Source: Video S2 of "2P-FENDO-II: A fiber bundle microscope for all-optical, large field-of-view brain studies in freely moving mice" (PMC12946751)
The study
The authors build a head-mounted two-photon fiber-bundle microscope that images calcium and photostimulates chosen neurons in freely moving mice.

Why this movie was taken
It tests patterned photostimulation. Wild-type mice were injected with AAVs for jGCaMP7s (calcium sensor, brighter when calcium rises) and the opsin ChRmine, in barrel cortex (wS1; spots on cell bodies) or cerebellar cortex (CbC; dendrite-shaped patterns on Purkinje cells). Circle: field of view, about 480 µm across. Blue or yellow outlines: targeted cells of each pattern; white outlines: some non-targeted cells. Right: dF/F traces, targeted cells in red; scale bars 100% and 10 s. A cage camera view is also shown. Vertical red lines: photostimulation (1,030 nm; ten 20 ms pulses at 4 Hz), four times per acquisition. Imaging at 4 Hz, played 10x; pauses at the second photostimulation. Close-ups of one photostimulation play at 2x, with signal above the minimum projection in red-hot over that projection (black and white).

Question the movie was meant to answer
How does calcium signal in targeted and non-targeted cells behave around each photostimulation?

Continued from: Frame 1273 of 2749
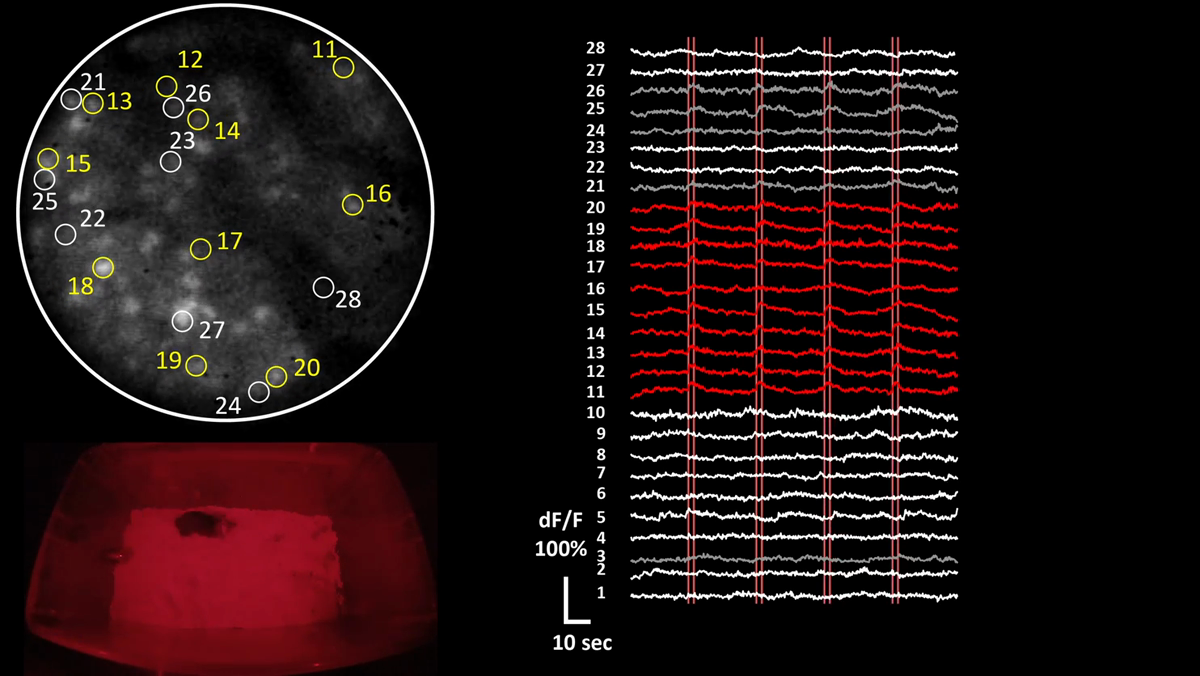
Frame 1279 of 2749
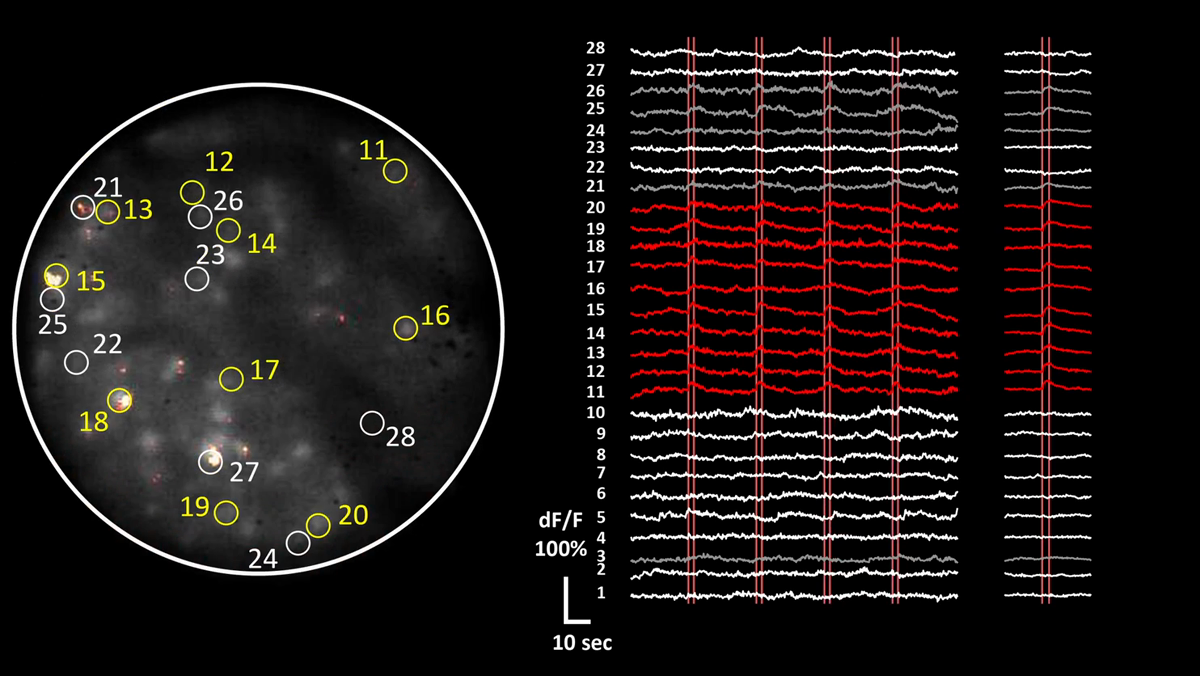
The second-pattern neurons are probably shown just before a train: targets 11–14, 16, 17, 19 and 20 have little jGCaMP7s signal above their minimum, so ChRmine-driven loading is not yet visible. Targets 15 and 18 are already elevated, as is untargeted 27. Ongoing spiking could explain this, with leftover calcium also possible in 15. The signal fills only part of 15, 18 and 27, however, so slight brain movement against a bright cell body could contribute. Nothing clearly changes across these few frames.

The new single-stimulus traces, again probably four-trial averages, keep a locked rise of about 13–21% dF/F in most targets, while 16 and 18 stay below 10%. Former targets 1–10 are nearly flat, including 5, so its earlier bump was probably spontaneous. Cell 25 keeps a rise and slow decay like those of 15, as expected from their shared signal, and 21 and 26 keep bumps of about 10%, whereas 24 gains only about 3%. Signal therefore reaches beyond the targets, but only beside some of them.

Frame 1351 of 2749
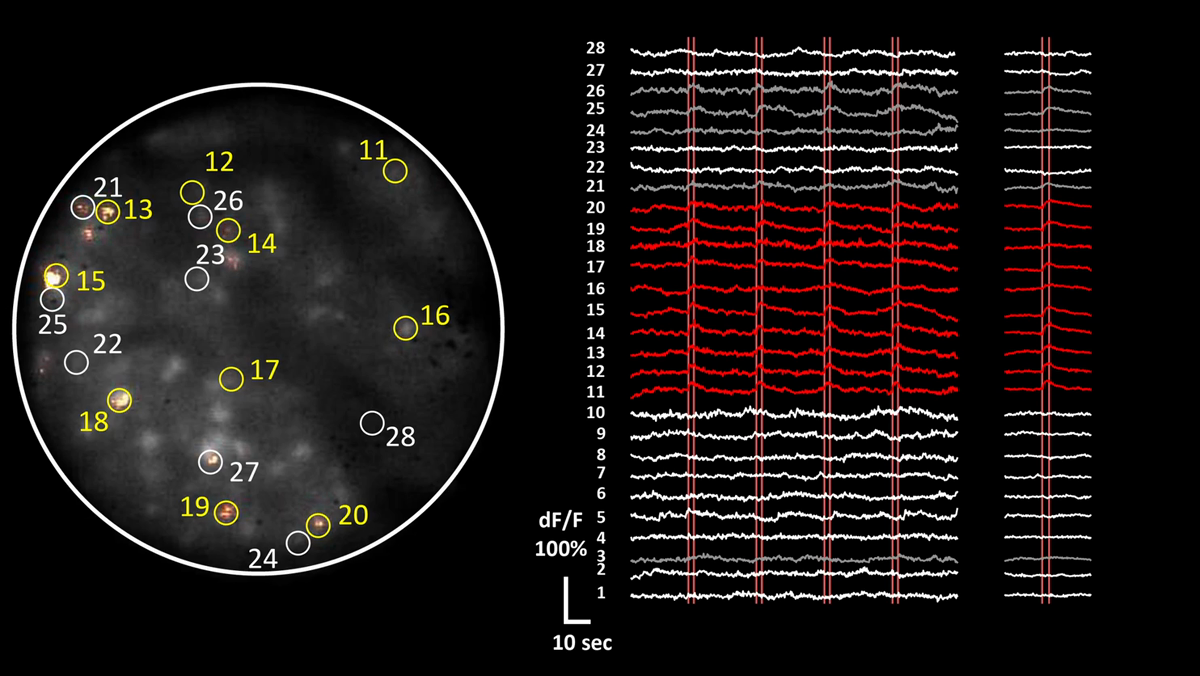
The second-pattern neurons load calcium during the pulse train, as ChRmine-driven spikes let in calcium faster than the cells clear it. jGCaMP7s brightens in 11, 13, 14, 19 and 20 and intensifies in the already elevated 15, with a small gain in 16 and a brief one in 17. Target 12 shows no clear rise here despite its averaged response, perhaps because a small absolute gain over dim fluorescence falls below the display range.

After the light stops, 11 loses its signal within seconds and 14 fades more gradually, while 13, 15, 19 and 20 remain elevated, probably from larger calcium loads or continued spiking. Target 18 barely changes, so its signal was mostly not light-driven; 27 does not rise either.

Signal enters 25 mainly on the side facing 15 as 15 peaks, favouring shared neurites or optical mixing over independent firing. Cell 21 brightens early in the train, so stray excitation or local drive remains possible. A patch between 14 and 23 appears only after the light, perhaps from delayed network activity or movement.

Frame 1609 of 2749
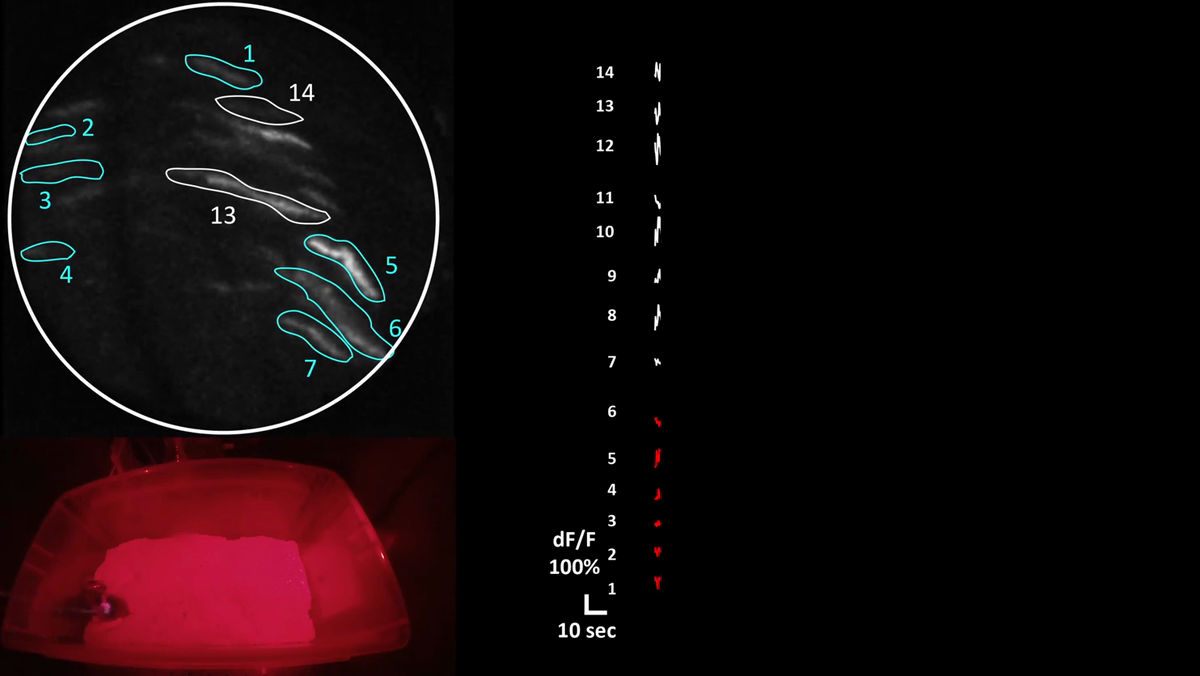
In the last view of barrel cortex, the targeted neurons continue clearing calcium: 13 and 20 return almost to minimum and 19 fades, while 15 stays high. Target 18 and untargeted 27 dim together, which fits a shared non-stimulus cause such as slight movement.

The system is now cerebellar cortex, before any stimulation. Purkinje cells have flat, fan-shaped dendritic trees, so from the surface each appears edge-on as a strip. Dendrite 5 is the brightest target, while 1–4 are dim, perhaps from different expression, depth or activity.

These dendrites are already active. In only about two seconds, several untargeted traces, especially 10 and 12, swing by roughly 150–200% dF/F. In other work, climbing-fibre input triggers dendritic calcium spikes about once per second, the probable cause here, though movement could contribute. Driven responses must therefore be separated from large spontaneous ones. Dendrite 7 is outlined like a target, but its trace is drawn as untargeted, so its status is uncertain.

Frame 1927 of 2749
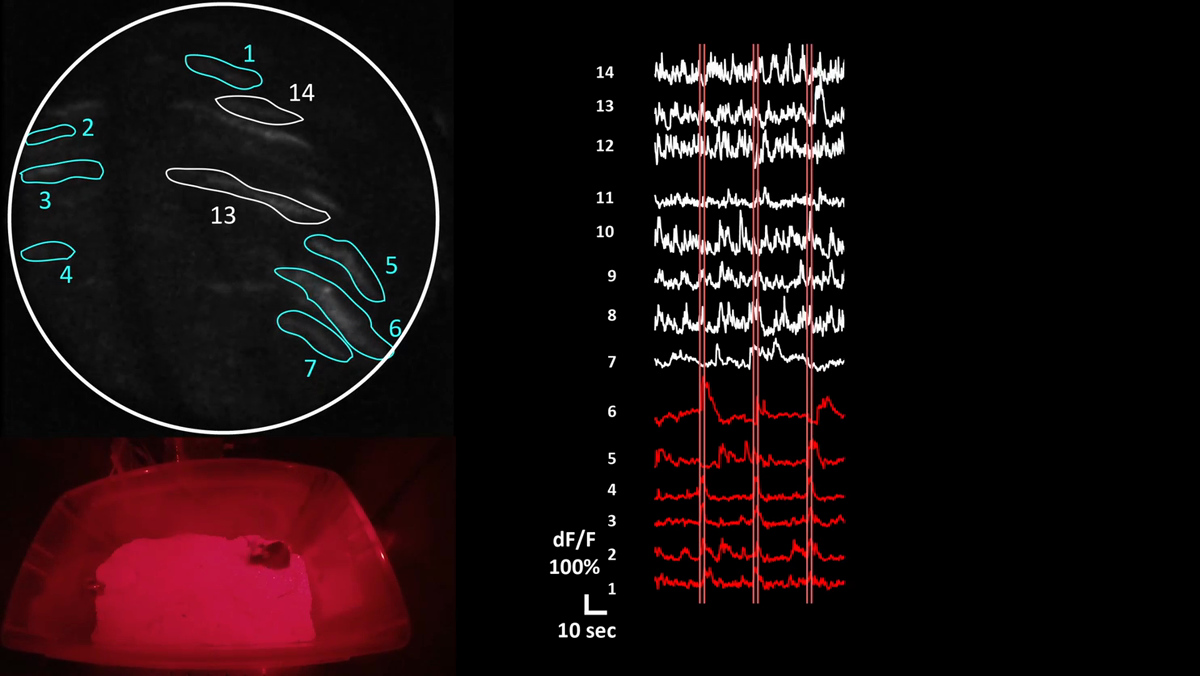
The Purkinje dendrites answer light less uniformly than the cortical neurons, with driven calcium superimposed on lively ongoing activity. Dendrite 6 rises by roughly 200% dF/F at the first train and falls over about 8 s. At the second it rises by over 100% but falls almost at once, and at the third it stays flat until about 2 s after the light. Dendrite 4 steps up by about 110% at each train and 3 by about 80–105%, while 1 and 2 also fluctuate between trains. ChRmine current probably depolarizes the dendrite enough to open its voltage-gated calcium channels, with the outcome depending on its state at that moment.

During the second train 5, 6 and 7 are all bright, but only 6 brightens with the light. Dendrite 5 had peaked about 4 s earlier and 7 began rising just before the train, so neither response is clearly driven. At the third train 5 does climb by about 100%, starting with the light and lasting some 5 s. Untargeted 13 and then 6 follow it around the time the mouse crosses the cage, perhaps through movement-related input or tissue shift.

Untargeted 8–14 keep swinging without consistent locking. Dendrite 5's initial brightness faded before any light, so activity contributed to it, perhaps beside high expression.

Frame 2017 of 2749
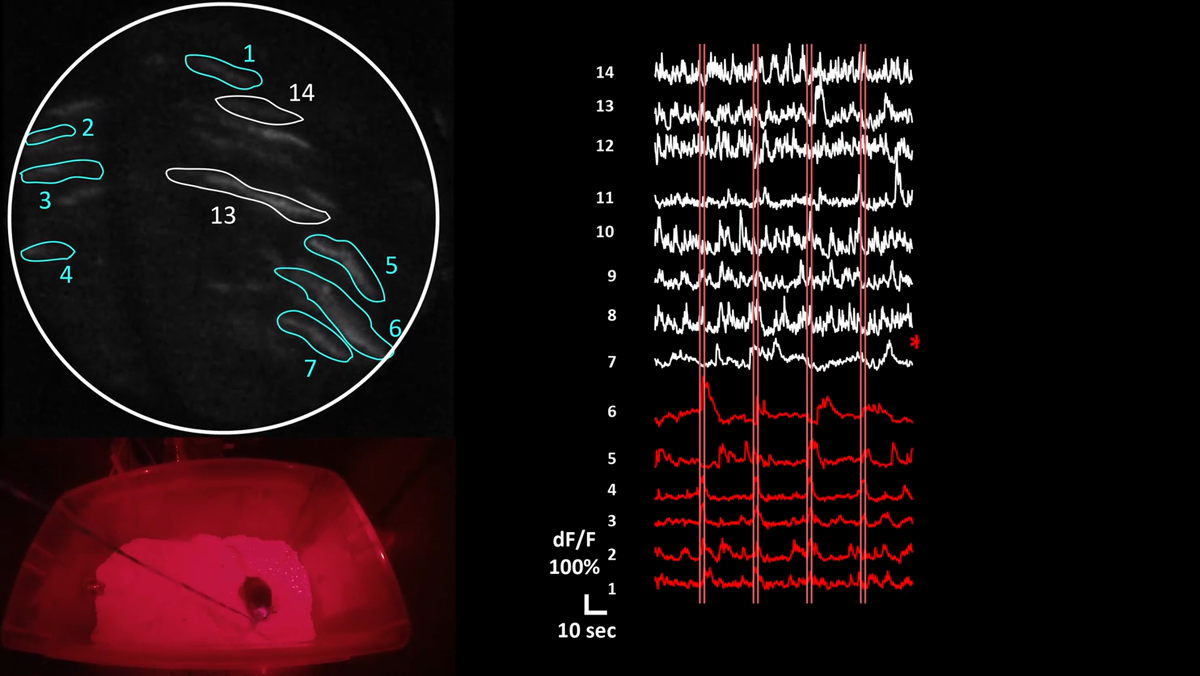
The Purkinje dendrites again combine light-linked and ongoing calcium signals. At the fourth train 5 and 6 brighten strongly in the tissue. Dendrite 4 again steps up by nearly 100% dF/F, whereas 3 rises by only about 50%, half its first response, so its driven signal has weakened over the trains. Dendrite 6 falls slowly over roughly 10 s, but its rise is well below its first, so the driven gain stays variable, perhaps because the dendrite's excitability or recent activity differs at each train.

About 10–16 s after the light ends, 13, 7, 5 and 11 rise in close succession as the mouse moves through the cage. Dendrite 5 reaches about three-quarters of its stimulated brightness and 11 climbs by roughly 200% dF/F. Movement-related climbing- or parallel-fibre input could cause this, though tissue shift is possible; in other work locomotion made Purkinje dendrites more often active together (PMC3411825). Dendrite 11 also peaks just before the fourth train but not at the others, so that is probably coincidence.

Dendrite 7 stays quiet at this train, and the asterisk now beside its trace probably marks it as targeted but unresponsive, perhaps through low ChRmine expression.

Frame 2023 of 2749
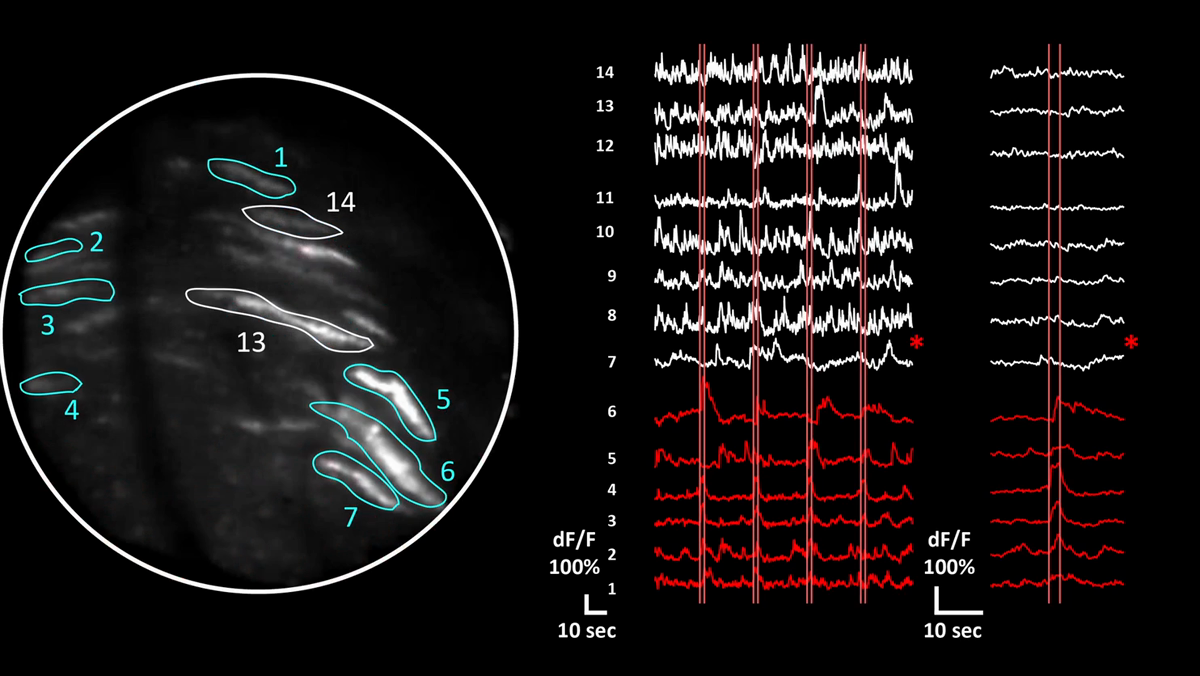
Averaged over what are probably the four trains, the Purkinje dendrites show a light-locked calcium response hidden within ongoing activity. Dendrites 3 and 4 rise sharply during the train, 4 by roughly 100% dF/F and 3 by somewhat less, then fall within a few seconds. Dendrite 6 climbs by about 80% and stays raised for over 10 s, while 1, 2 and 5 gain less. These brief and prolonged courses may reflect different calcium loads or continued dendritic spiking. In its single trials 4 jumps to a flat top that lasts as long as the light and then drops quickly, so stimulation-light contamination probably adds to the brief signals.

Dendrites 8–14 nearly flatten, as expected if their swings were independent of the light. Dendrite 7 also lacks a locked rise despite adjoining 6, arguing against strong signal mixing there.

The tissue is probably shown before a train, with almost no jGCaMP7s signal above minimum. Dendrite 5's minimum is among the highest, so expression or focal depth contributes to its brightness, along with its activity.

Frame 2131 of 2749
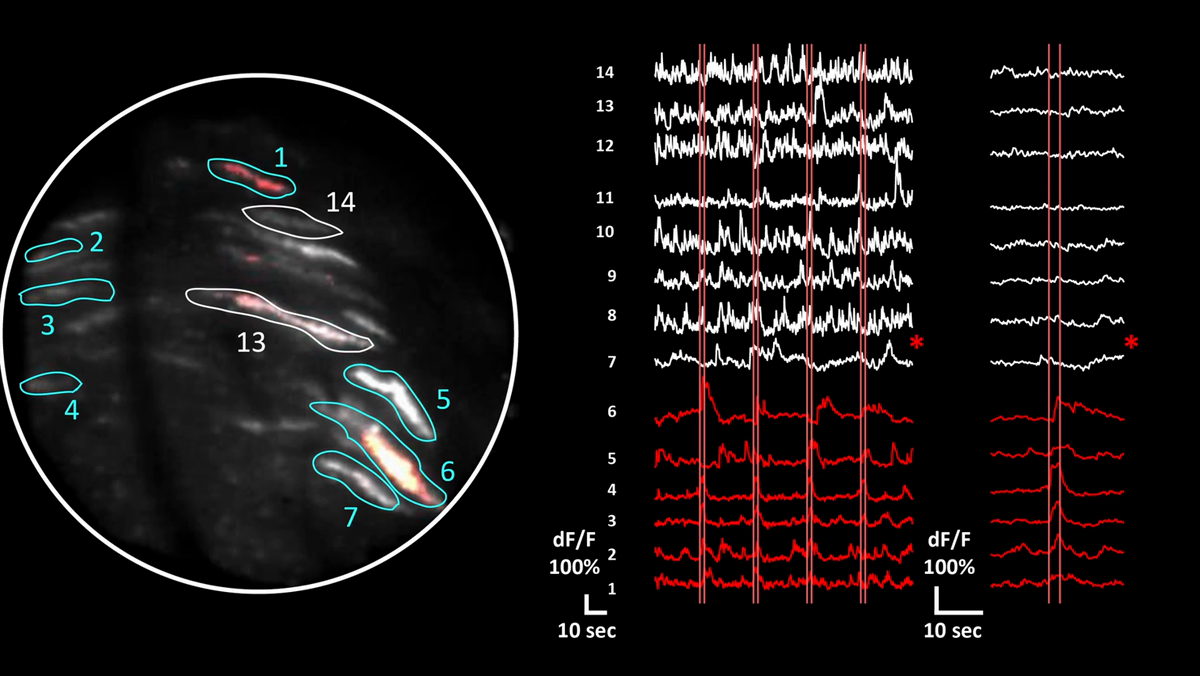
The targeted Purkinje dendrites now take up calcium, but with different spread and duration, probably because ChRmine current recruits each one's voltage-gated channels to a different degree. Dendrite 6 brightens first at its outer end, with a faint rise in 4; the signal then fills most of its broad part but not its thin taper. That could be local calcium entry recruiting more of the arbor, although uneven light or sensor could also set the limits.

With the stimulation marker on, 1, 3 and 4 are bright and 2 just visible. As the light ends, 2, 3 and 4 all drop nearly to minimum, whereas 6 stays high and 1 persists. So sustained 6 and brief 3 and 4 match their averages, though stimulation-light contamination may sharpen the brief ones.

Targeted 5 and 7 show no clear gain. Untargeted 13 brightens modestly early in the light, drops back before it ends, and rises again more weakly several images later. Its flat average suggests ongoing climbing-fibre activity or slight movement.

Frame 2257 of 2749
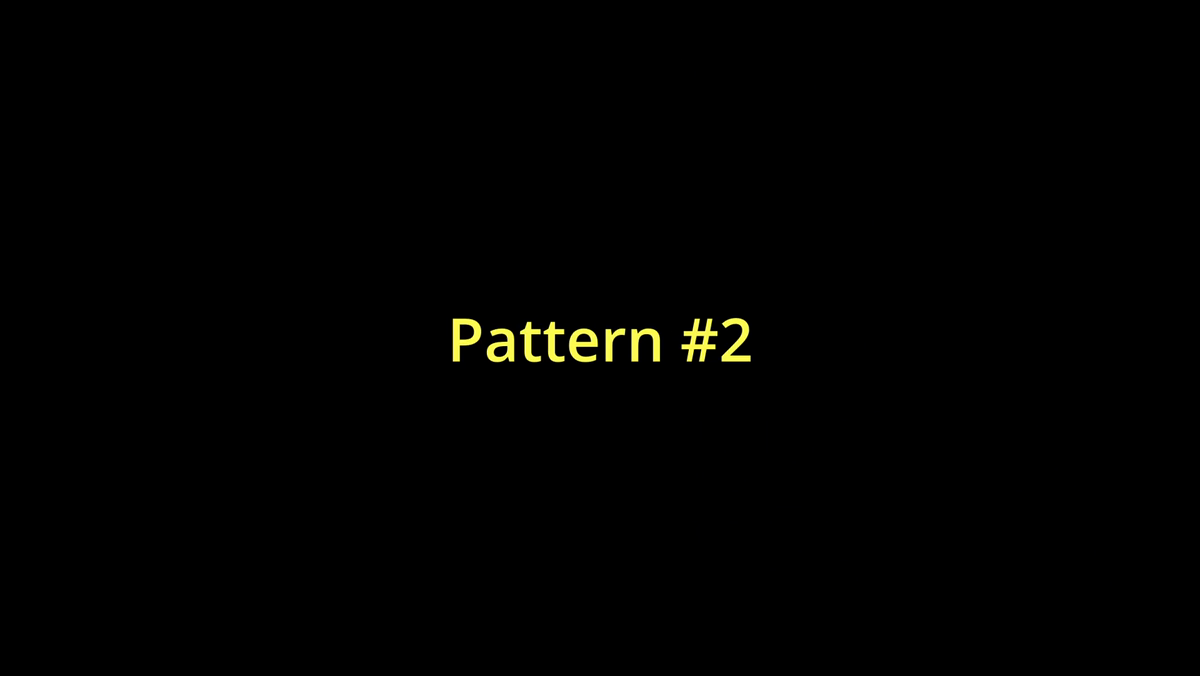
No Purkinje dendrite is visible now, so this interval adds no new evidence about calcium. The first cerebellar pattern ends with 6 still loaded, 1 modestly raised and untargeted 13 elevated. The close-up therefore does not show how 6 clears its calcium, and only its slow averaged trace suggests a return over more than 10 s.

The title announces a second light pattern, probably on dendrites that were untargeted before, as in cortex. That reversal would test whether the flat averages of 8–14 reflected missing light or missing ChRmine. It will be harder to judge than in cortex, because these dendrites swing by 100% dF/F or more without light, probably from climbing-fibre input. A driven response must recur at each train and survive averaging, while former responders 3, 4 and 6 should lose theirs.

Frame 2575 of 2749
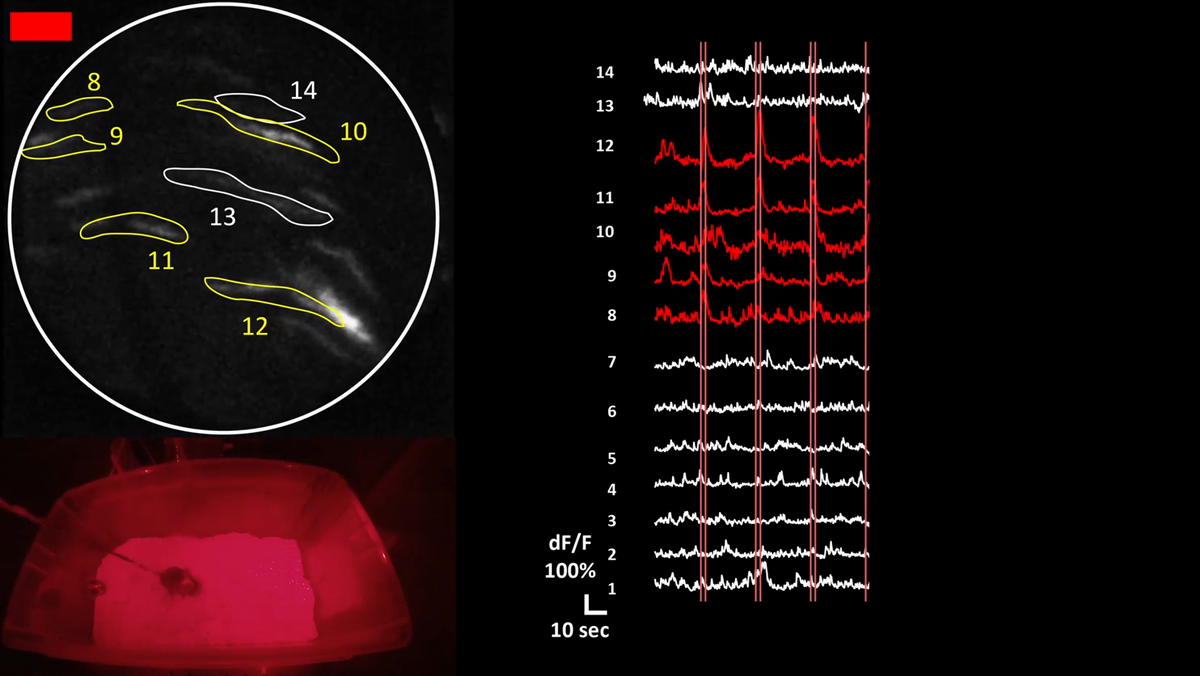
Purkinje dendrites that ignored the first pattern now respond when the light targets them, so they carry working ChRmine and had lacked only light. Dendrites 11 and 12 rise steeply at all three completed trains, by roughly 150–190% dF/F in 11 and 190–260% in 12, then fall within several seconds. During the second train, jGCaMP7s brightens along much of 12, as expected if depolarization opens calcium channels through much of the arbor, though stimulation-light contamination may add to it. Responses in 8 and 9 are smaller and vary between trains. Dendrite 10 more than triples its brightness at the third train but gains less at the first two, amid large fluctuations of its own.

Former responders 3 and 6 show no consistent locked rise; 4 makes only small bumps. Dendrite 1 rises around the second train and 13 around the first, but neither repeats, so ongoing activity or movement-related input is likelier.

A strip beyond 12's outer end, where 6 lay under the first pattern, flares about 15 s after the first and again after the second train, without light, and does not brighten clearly with any completed train. Its flare as the fourth train starts is therefore weak evidence of driving. The trace numbered 6 stays flat through these flares, so it may not sample this strip.

